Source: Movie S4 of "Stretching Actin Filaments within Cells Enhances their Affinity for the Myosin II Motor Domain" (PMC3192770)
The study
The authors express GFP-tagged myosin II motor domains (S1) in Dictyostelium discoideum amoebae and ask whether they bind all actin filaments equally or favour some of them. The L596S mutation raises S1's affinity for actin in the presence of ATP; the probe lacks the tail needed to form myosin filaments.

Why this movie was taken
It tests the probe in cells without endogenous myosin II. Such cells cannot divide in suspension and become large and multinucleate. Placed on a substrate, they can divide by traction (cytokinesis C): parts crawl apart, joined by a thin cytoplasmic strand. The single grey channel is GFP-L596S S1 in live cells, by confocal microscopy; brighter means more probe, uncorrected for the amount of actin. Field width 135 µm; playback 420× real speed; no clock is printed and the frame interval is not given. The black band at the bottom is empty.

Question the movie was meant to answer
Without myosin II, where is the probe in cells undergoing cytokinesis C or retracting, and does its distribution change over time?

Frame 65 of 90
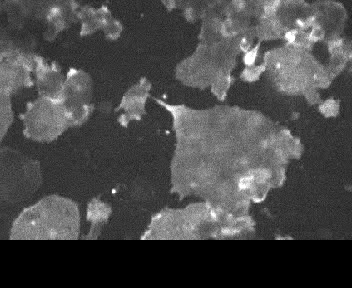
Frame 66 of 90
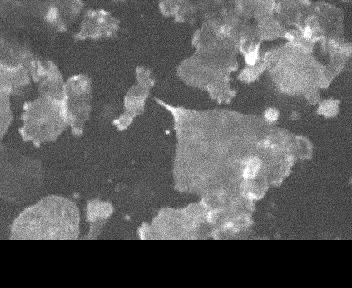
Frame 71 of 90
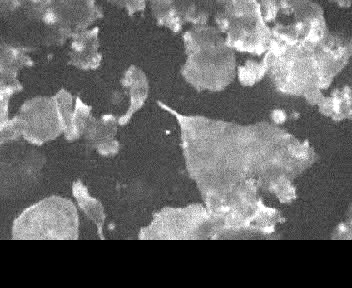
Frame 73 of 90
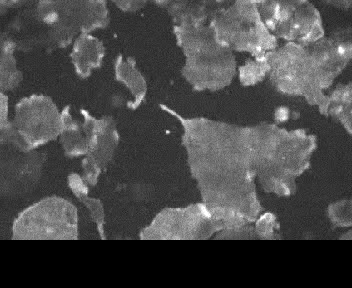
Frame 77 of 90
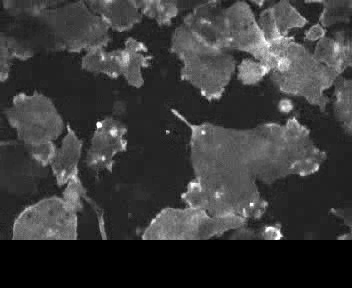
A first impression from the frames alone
Severed division strand keeps its probe enrichment while it is towed without its partner. Seen: a gap opens between strand and daughter at about frame 66 and widens. The strand stays straight, about 10 µm long and brighter than the cell body through frames 71-79, while the cell drags tip and root along. Established: a cut elastic strand under tension should recoil, and a probe that reports only load should leave once load is gone. Inference: either drag or lateral adhesion keeps the strand loaded, or the probe stays on slow-turnover, bundled or compacted actin that formed under tension and outlasts it. The second reading would mean the probe records mechanical history as well as present tension. Some probe persistence is already noted; what stands out is that it continues while the tip slides.

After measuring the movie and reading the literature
Cut division strand stays bright while trailing
In one dividing amoeba lacking myosin II, the strand left on the larger half stays bright with an actin-binding probe for about 14 minutes while trailing behind the cell, then shortens and dims within a minute or two, so it may have stayed under drag and need not remember past tension.

What cannot be tested comes first: this movie has no force measurement, substrate-contact image, actin reference or FRAP, so why the strand stays bright is open. Everything below concerns one strand.

Large Dictyostelium cells without myosin II can split by crawling apart. The last link is a thin strand rich in a GFP-tagged myosin head while it is stretched. The first reader saw that the piece left on the large cell stays bright after the daughter has gone, and asked whether the probe remembers past tension.

The observation is real. A thread reaches the daughter at frames 64-65 and a gap opens at 66; one frame is about one minute. From 66 to 80 the strand averages 1.8-2.3 times the cell body, against about 1.0-1.4 for free edges of the same cell at 72-80. The distal part brightens towards frame 77. A fixed bead stays near constant relative to the cell until then, so focus and gain alone do not explain it.

The premise of the interpretation is weak: losing the daughter need not mean losing load. Over frames 68-74 the tip moves 1.9 um and the root 4.6 um, so the strand lengthens, as a tail retarded at its tip would. At 80-82 the tip moves 6.6 um against 1.5 um, the strand shortens and swings, and contrast drops. Edge sharpness elsewhere does not change between 80 and 81, though the strand itself may have lifted.

Several measurements go against a simple load reading. At 77-80 the strand already shortens while contrast falls only from 2.33 to 2.00; contrast partly recovers at 82; and length and contrast changes do not covary (r=0.19). Residual drag is therefore only the best explanation, about 60%. Memory is about 20%, geometry or extra actin about 15%. Fixed intact strands carry more of this probe than phalloidin, unlike a myosin I head, but nobody has shown this after severing.

In Movie S7, one severed strand with GFP-myosin II vanishes within about three frames. Missing contraction may explain the lack of recoil here; strain and probe differ, so this is inference.

The paper already pictures the event: Fig. S4 shows the free bright strand at 70 and 75 min and marks its base as retracting cortex at 80 and 85. Its text does not analyse persistence after severing. What is added is a time course of one strand and a correction of the inference. Low interest.

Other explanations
1. Probe kept on slow-turnover or compacted actin after load is gone (memory): about 20%. For: about 14 min persistence, distal gathering, retained contrast during shortening at 77-80, partial recovery at 82; Fig. 3B probe edge/cytoplasm about 2.7 at the end of the trace after the lobe retracted, in cells that have myosin II. Against: unloading not shown; drop at 81. Needs FRAP and a cut; not run.
2. Thin-strand geometry or more actin, without extra affinity: about 15%. For: no actin channel; both cortices fall in one optical spot. Against: free edges 0.97-1.37 at 72-80; in fixed intact strands the probe exceeds phalloidin (Figs. 1F, 4A-B, S3D) and a myosin I head does not (Fig. 2C). Those strands were not severed.
3. Gain or focus alone: under 5%; bead and second-cell ratios argue against it for 66-77. It may contribute after 78.
(Compatible with any of these: a tether to the daughter carrying no probe, under 10%; the daughter leaves and turns, and the tip later follows the large cell, checks.)
Lack of recoil after cutting: absence of myosin II is plausible and the S7 collapse fits, but that is one event with a different strain and probe and unprinted frame interval.

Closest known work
Nearest: PMC3192770 (opened), the source: same movie; reports enrichment in strands while stretched and in retracting cortex, and pictures this severed strand. Left over: a measured time course of one strand after severing. 
PMC5071871 (opened at passages): in vitro; offers as one alternative that an inhibitory effect of S1 on actin persists after S1 leaves; no cells after load removal. 
PMC7246755 (opened at passages): review linking tension, actin cooperativity and myosin binding; no severed strand in those passages. 
PMC5735089 (opened at passages): Dictyostelium thread cutting depends on adhesion and traction, about 60 s from thread to cutting on substrate; no S1 probe. 
Others seen only as search results.

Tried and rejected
Raw brightness: rejected because gain and background change. Length predicting contrast: strong-looking with hand-picked ends; with automatic ends rho 0.76 across frames, partly a shared time trend, and no relation in frame-to-frame changes (r=0.19, p=0.51): no claim. Numeric decay for S7 failed because the window included cell body (138-152, flat): S7 used visually only. Other candidates in S4: the upper-right process stays very bright while shortening but is crowded and its severing is unclear; spikes and the bottom strand are crowded or leave the field. None is counted.

